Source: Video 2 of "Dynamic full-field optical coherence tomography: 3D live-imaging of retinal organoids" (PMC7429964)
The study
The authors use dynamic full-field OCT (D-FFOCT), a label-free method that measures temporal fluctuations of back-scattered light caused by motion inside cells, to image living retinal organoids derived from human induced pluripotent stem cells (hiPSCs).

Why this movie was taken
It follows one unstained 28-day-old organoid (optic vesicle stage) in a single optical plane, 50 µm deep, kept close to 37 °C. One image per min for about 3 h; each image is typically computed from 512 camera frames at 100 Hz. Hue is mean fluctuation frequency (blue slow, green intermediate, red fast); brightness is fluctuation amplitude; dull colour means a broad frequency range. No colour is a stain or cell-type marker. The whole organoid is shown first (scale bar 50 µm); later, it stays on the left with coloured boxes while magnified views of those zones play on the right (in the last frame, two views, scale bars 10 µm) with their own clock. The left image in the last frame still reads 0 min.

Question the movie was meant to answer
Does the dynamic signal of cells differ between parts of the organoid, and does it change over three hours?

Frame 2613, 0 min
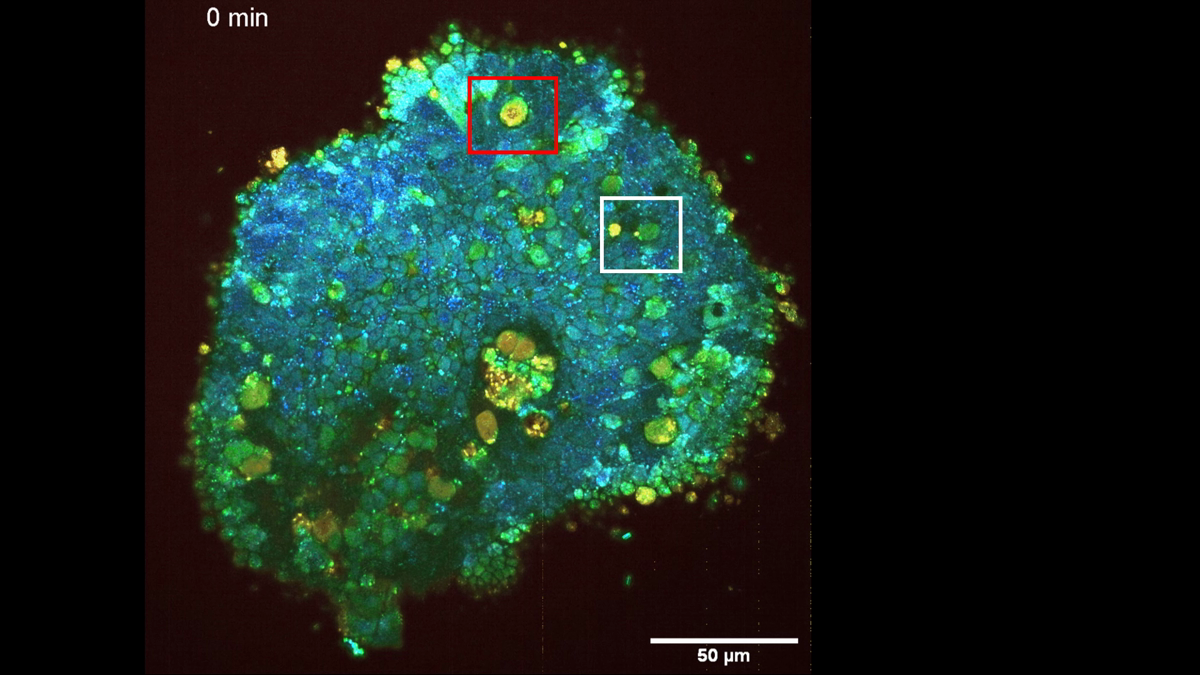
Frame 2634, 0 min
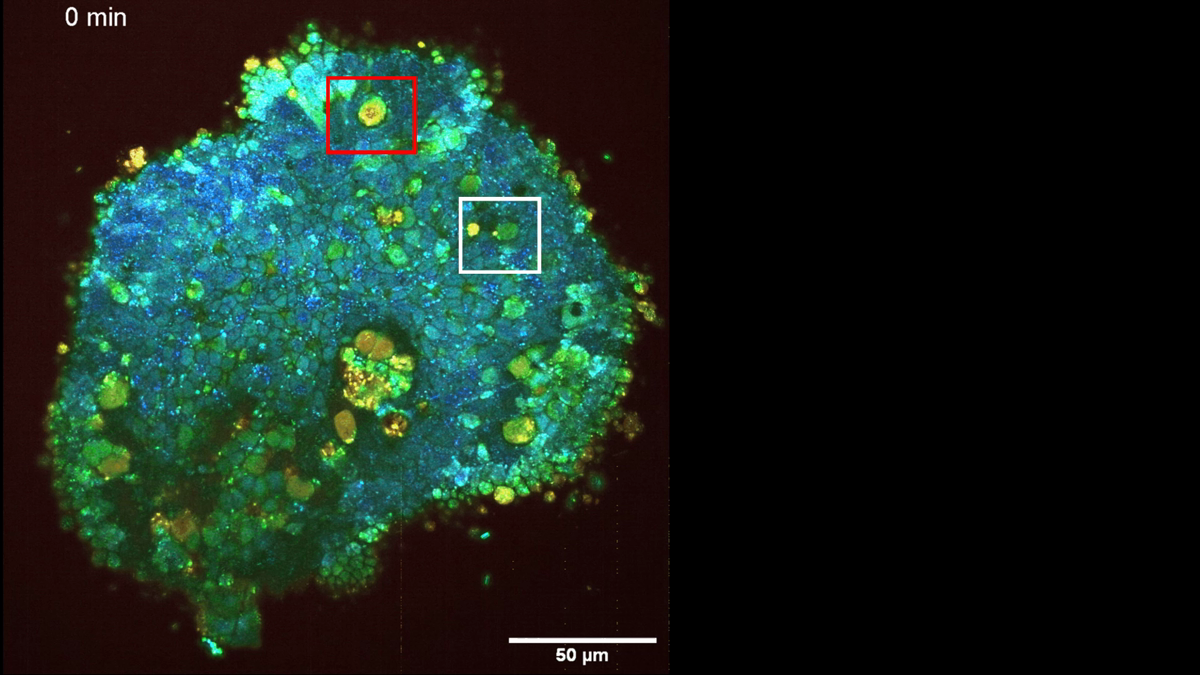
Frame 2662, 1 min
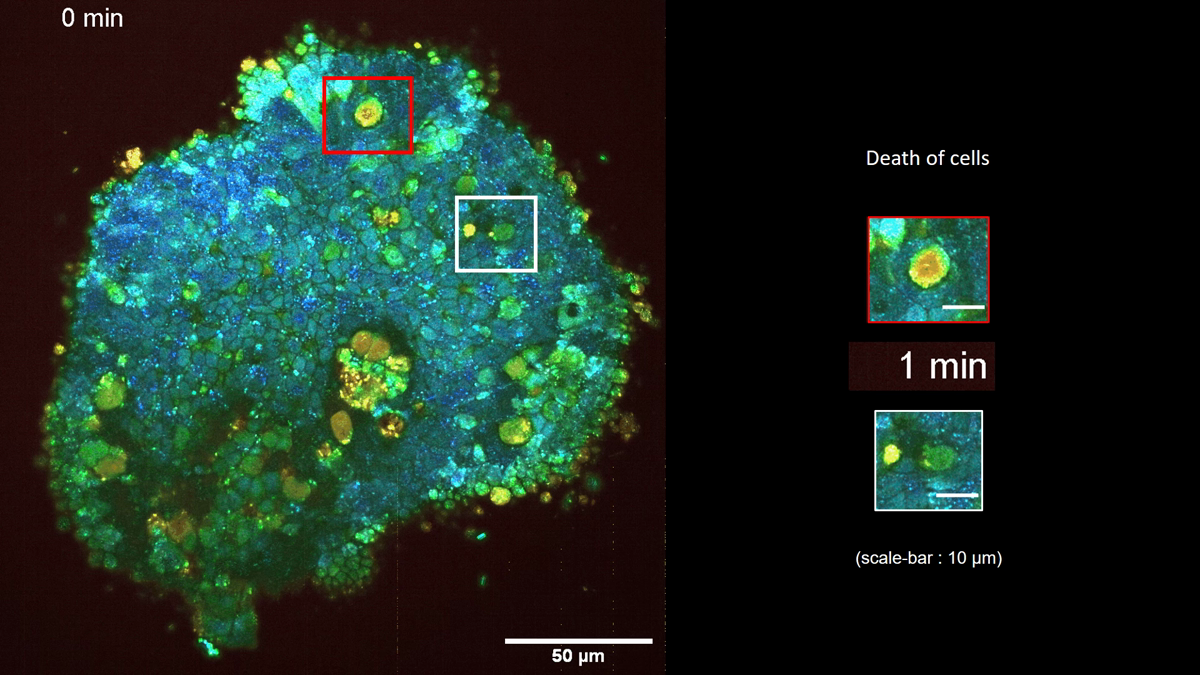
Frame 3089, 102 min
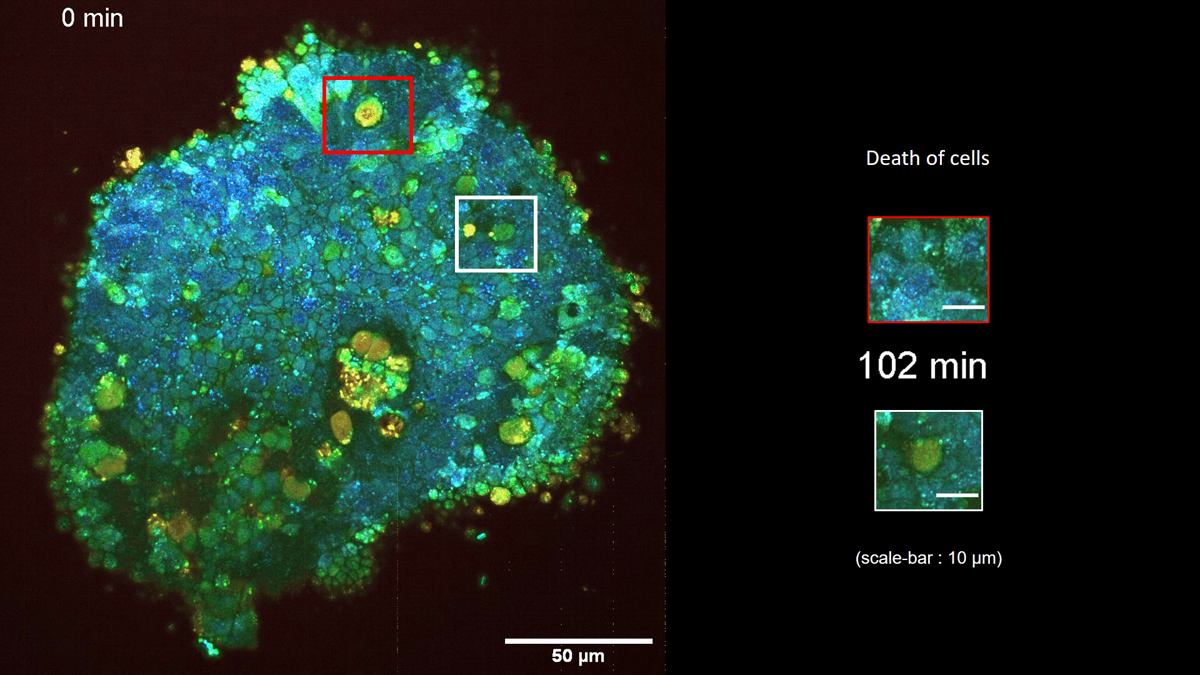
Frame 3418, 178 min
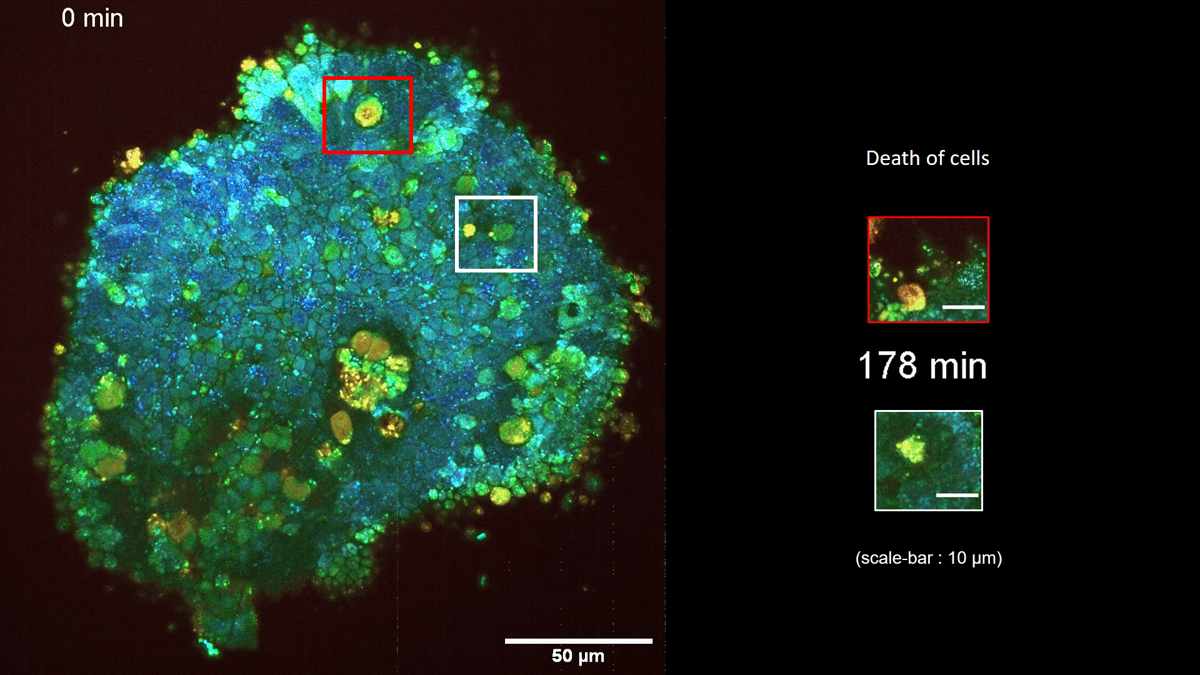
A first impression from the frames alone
A long pre-death phase of faster, broader-band internal motion, followed by abrupt fragmentation. Seen: the cell has smooth, intermediate-speed fluctuations at 1-42 min, rounds up, and becomes progressively duller and faster at 88-156 min without shrinking. Within about 8 min (165-173 min) bright grains spread over it, leaving a ragged granular body by 178 min. Slow neighbours stay recognisable to about 100 min at one depth level. Inference: the shift in the frequency spectrum comes more than an hour before the shape change, so it may be an early label-free sign of commitment to death, for example as the cytoskeleton frees organelles or ATP-driven transport gives way to thermal motion. The background shows that signals differ but does not describe such a lead time.

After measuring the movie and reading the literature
Cell's inner motion quickens before it fragments
In a living mini-retina, one cell's internal flicker became faster, and later weaker, for over an hour before the cell turned into a grainy ball; in a second mini-retina four other cells reached a similar fast colour and two of them stayed smooth for over an hour, until the movie ended, so the change does not by itself announce imminent death.

First, the limits. This is one cell and one complete event. Raw spectra, depth stacks and a death reporter are not available, and the one check of prediction that could be made came out against it: in the paper's D29 movie four cells reach a similar hue, and two stay smooth for at least 72 min, until tracking ends; two are ambiguous and none shows the full sequence. Colour alone therefore gives no fixed countdown to death.

What is seen: the cell labelled by the authors as dying drifts from green to orange long before it breaks up. Hue falls from 0.336 in the first 20 min to 0.312 at 40-60, 0.272 at 80-100 and 0.185 at 140-160 min. Brightness holds to about 75 min and then falls by about a third. Area does not shrink until about 165 min; a granular ball has replaced the smooth body by 173 min.

Two parts of the original description fail. The duller, broader-band look is shared with surrounding tissue. And the ending has warning: grains lie at the edge from the first minutes, and a one-sided cap persists from about 115 min. Rounding overlaps with the early hue change.

Hue is the mean of a normalised spectrum, so a weakening signal drifts toward fast camera noise. Mixing with measured background predicts a late hue of 0.31; 0.175 is observed. For tissue the same model matches late but misses by 0.024 at 60-75 min. Neither of two similar smooth cells in the plane reddens while tracked. The shift thus looks cell-specific, within a compressed, rescaled display. Tissue correlation shows no jump during granulation, but it is lower at about 117-134 min and the cell's own correlation dips near 153 min, so slow axial sliding may contribute to the last step.

What is untested: that the cell is dying, commitment, and any cytoskeletal or ATP mechanism. Here granulation followed about 30-45 min after hue neared 0.2.

The paper reports fast activity before disappearance in other cells and shows this cell only in the movie, not in Fig. 2. Faster dynamics in PI-labelled dying cells and in oxidatively stressed RPE are published (PMC9187748), and speckled yellow cells in organoids are assigned to dying cells. What is left as new is the hour-scale, fast and then dimming course in one cell before granulation: a plausible new case of a known effect. Blind scoring of outcome from raw per-cell spectra, with depth stacks and a caspase or PI reporter, would decide.

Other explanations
1. Slow axial slide: a granular neighbour or the cell's own granular cap slides into the plane as the smooth body leaves. About 0.25 for the final granulation, less for the hue trend. For: cap enters from one side, smooth crescent left at lower right at 168-172 min, cell-window correlation dips near 153 min, organoid deforms, drift about 5 µm/h with 1.7 µm axial resolution and intermittent plane locking. Against: footprint replaced in place, no tissue correlation drop during granulation.
2. Signal loss drifting toward fast background noise. About 0.1 as main cause. For: hue is the mean of an L1-normalised spectrum, V falls, tissue's late shift is accounted for. Against: predicts 0.31, observed 0.175; CTRL1 loses V (0.61 to 0.53) without reddening. The noise model uses display values and is approximate.
3. A neighbour or phagocyte forms the cap. About 0.1. For: one-sided grains long before; against: no separate cell body resolved.
4. Non-lethal stress or cell-state change, with granulation unrelated or much later. About 0.3, overlapping the main reading. For: 2 of 4 D29 cells persist; stressed RPE is also faster.

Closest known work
Nearest, PMC9187748 (passages read): D-FFOCT of RPE; PI-labelled dying cells have faster (red) dynamics and condensed nuclei, late-apoptotic detached cells are bright red, dead cells dark, oxidative stress gives a brighter, faster profile. Same: faster dynamics with dying or stress. What is left as new: an hour-scale course in one cell, with amplitude falling rather than rising before granulation.
PMC10539404 (passages read): speckled saturated yellow cells in organoids assigned to dying cells, like the end state here; no pre-death time course in those passages.
PMC4702146 (passages read): tissue-level Doppler; enhanced high- and low-frequency bands used as an apoptosis signature; not single-cell.
PMC12384366 (search abstract only): FF-OCT of HeLa apoptosis and necrosis morphology; not opened.
PMC9047449 (search abstract only): quantitative phase imaging of single-cell death dynamics; not opened.

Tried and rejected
First segmentation merged the cell with its dark halo and was discarded; the second is used, though some outlines include or cut grains. Noise dilution rejected as the main cause. Field-wide colour drift not supported, from 2 control cells. Sudden whole-field plane jump at granulation not seen, but cell-window correlation dips, including near 153 min, remain unexplained. A yellow body at the differentiation boundary becomes ragged and later ring-like; it was already yellow and the zone changes, so not counted. D29 C and D not counted as deaths or recoveries: C shrinks with rim grains and D turns green-cyan while neighbours change. Also in D29, cell E drifts 0.42 to 0.31 and a blue cell 0.53 to 0.42 while staying smooth, so some reddening is common there. D29 colours flicker between frames; early parts of tracks A, B and D show other structures at that position.

